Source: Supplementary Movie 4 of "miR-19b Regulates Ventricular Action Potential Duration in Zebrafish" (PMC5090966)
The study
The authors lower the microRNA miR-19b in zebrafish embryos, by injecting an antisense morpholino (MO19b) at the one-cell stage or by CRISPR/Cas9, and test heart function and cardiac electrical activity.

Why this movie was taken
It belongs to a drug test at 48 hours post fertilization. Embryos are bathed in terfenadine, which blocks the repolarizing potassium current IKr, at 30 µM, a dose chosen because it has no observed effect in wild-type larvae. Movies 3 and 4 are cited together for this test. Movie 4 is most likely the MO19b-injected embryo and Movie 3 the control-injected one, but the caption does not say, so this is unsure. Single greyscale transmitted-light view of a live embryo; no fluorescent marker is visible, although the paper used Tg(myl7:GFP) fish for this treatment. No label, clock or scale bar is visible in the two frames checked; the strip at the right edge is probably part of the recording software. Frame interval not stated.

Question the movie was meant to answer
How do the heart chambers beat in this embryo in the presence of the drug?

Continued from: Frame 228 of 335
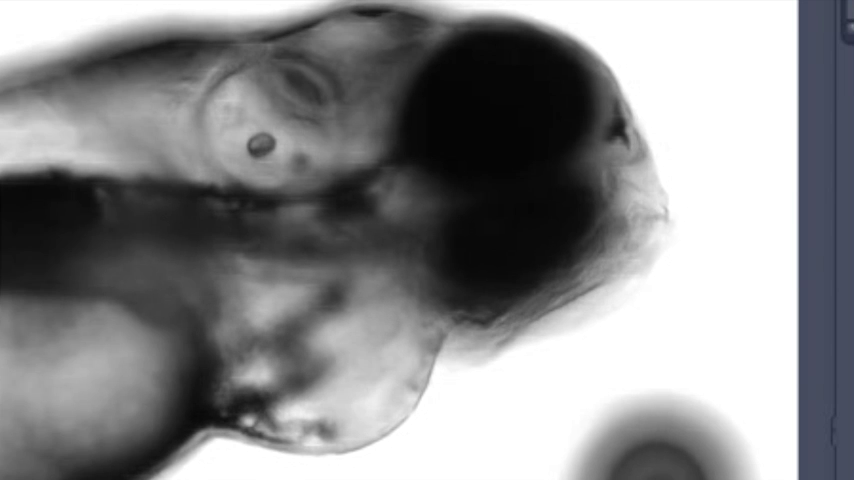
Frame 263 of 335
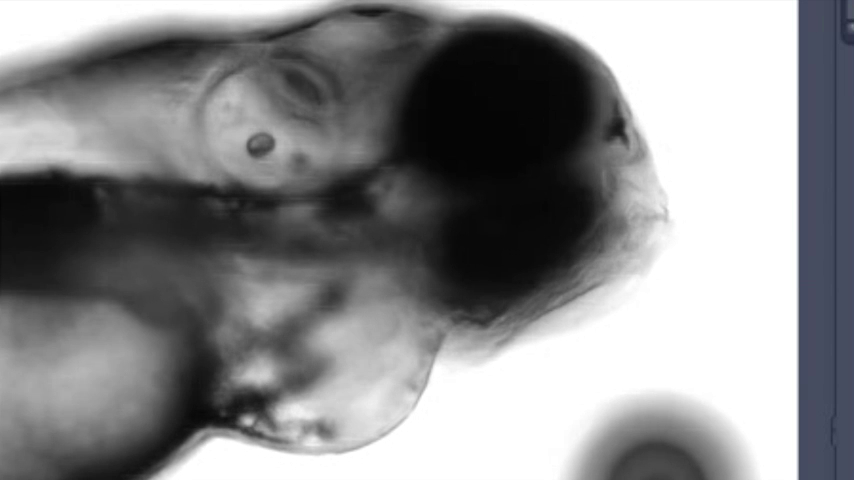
The ventricle fires again on time, and the next atrial contraction once more goes unanswered. At frame 239 to 240 the haze clears and the middle of the strip is thick and dark, as expected of atrial contraction topping up a filled ventricle. From 241 the lobe swings into the pericardial cavity, making a seventh ventricular onset at the predicted time. The lobe is compact by 251. At about frame 260 the haze clears again and the middle of the strip darkens, probably the atrium contracting; by 262 to 263 the haze is back and the lobe has only broadened.

The state at 263 closely resembles that at 228, so the block has neither worsened nor reverted to 1:1 conduction. If playback is near 30 frames per second, the ventricle beats about 47 times a minute and the atrium about 95. In the companion movie of this drug test, an embryo without a swollen pericardial sac beats 1:1 about every 14 frames. If both were recorded at the same rate, the atrium here, at 19 frames, is also slow, so slowed pacing accompanies the block. The cause is not shown. The pericardial oedema is unchanged and ejection remains unproven.

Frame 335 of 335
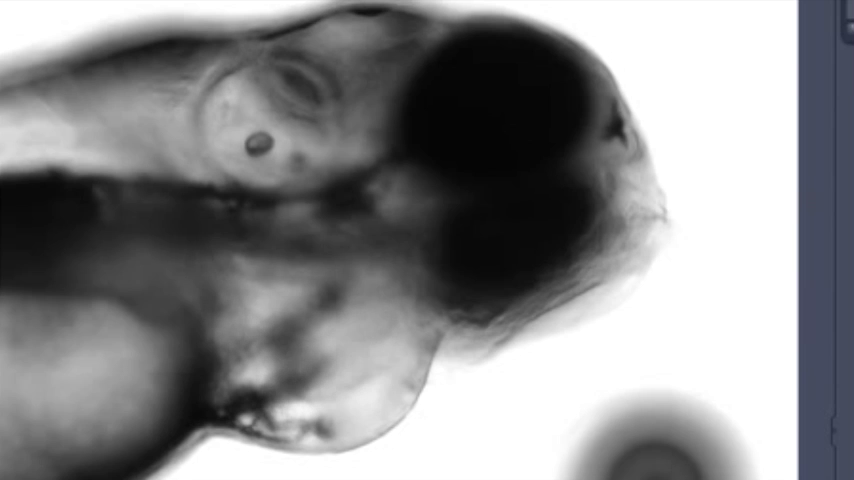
The ventricle keeps answering every second atrial beat to the end of the movie. At frame 277 the haze clears and at 279 the lobe swings into the pericardial cavity, with the pale gap open by 280 and recovery by about 290. At frame 297 the middle of the strip is dark and clear of haze, as in an atrial contraction; by 303 the haze is back and the lobe has broadened without swinging out, so this impulse again seems blocked. The heart then fills quietly, the atrium contracts near frame 315, and the ventricle fires at 317, with the lobe fully swung out by 321 and recovered by 330. At 334 to 335 the haze clears again, probably the next atrial beat; its outcome is not recorded.

The beats at 279 and 317 complete nine ventricular onsets, 36 to 39 frames apart. Stable 2:1 block is therefore the best reading. Reduced repolarizing reserve under IKr block could explain it, but without electrical recordings or a known embryo identity, a conduction defect remains possible. Oedema persists, and forward ejection remains unproven.

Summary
In zebrafish, the atrium paces and fills the ventricle, and each ventricular cell must repolarize, partly through IKr, before it can fire again. This heart is mechanically active but abnormal, a stretched tube in an oedematous pericardial sac. Its ventricle probably contracts each time a lobe swings out and a pale gap opens beside the strip. This happens nine times, starting near frames 14, 51, 89, 127, 166, 202, 241, 279 and 317, at intervals of 36 to 39 frames. Just before each swing, by about 0 to 3 frames, the hazy tissue on the yolk side clears, probably the atrium contracting. The same clearing also occurs alone midway between swings, near frames 31, 68, 106, 144, 182, 220, 260 and 297; the last, at 334, has no recorded outcome. The atrial interval is thus about 19 frames throughout. The rhythm neither worsens nor recovers.

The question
The movie answers this partly. The chambers most likely beat in steady 2:1 block, two atrial contractions for each ventricular one, throughout the recording. Frames 145 to 166 show it best: an atrial movement near 145 brings no swing, whereas one of similar size at 164 is followed by a swing at 166. The yolk-side haze changes at every beat and the lobe swings only at every second one, which supports calling them atrium and ventricle, though chamber identity remains inferred and forward ejection is not visible. In the companion movie of the same test, an embryo without a swollen sac beats 1:1 about every 14 frames, so this heart differs in conduction and, if frame rates match, in pacing too. The labels of the two embryos are unknown, and one embryo cannot show whether miR-19b loss, terfenadine or both caused the block, or whether repolarization is slow.

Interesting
First, the block is fixed, with evenly spaced inputs of similar size, so a weaker atrial beat is unlikely to explain the missed responses. The ventricle or atrioventricular canal may recover in more than one atrial interval but less than two. In explanted, paced zebrafish embryonic hearts, terfenadine lengthened the action potential and produced 2:1 responses [PMC7844309], so the ventricle is a reasonable suspect. I am fairly confident of the pattern, not its site. Voltage mapping at both chambers and the canal, while varying atrial pacing rate, would locate it.

Second, after each beat the lobe retracts smoothly, but the middle of the heart stays pale for about 15 frames and darkens only when the unanswered atrial contraction arrives; it then darkens slowly until the next beat. The ventricle may stay partly contracted too long, as with a prolonged action potential, or may relax but refill mainly by atrial contraction. This is speculative, since rotation could contribute. Simultaneous voltage, calcium and wall imaging would separate these.

Third, the head-directed end barely moves in any beat, and the heart looks poorly looped. Weak ejection or tethering by a stretched tube could explain this; confidence is low. Tracking labelled blood cells and comparing embryos before and after the drug would test whether the oedema and poor output predate terfenadine.

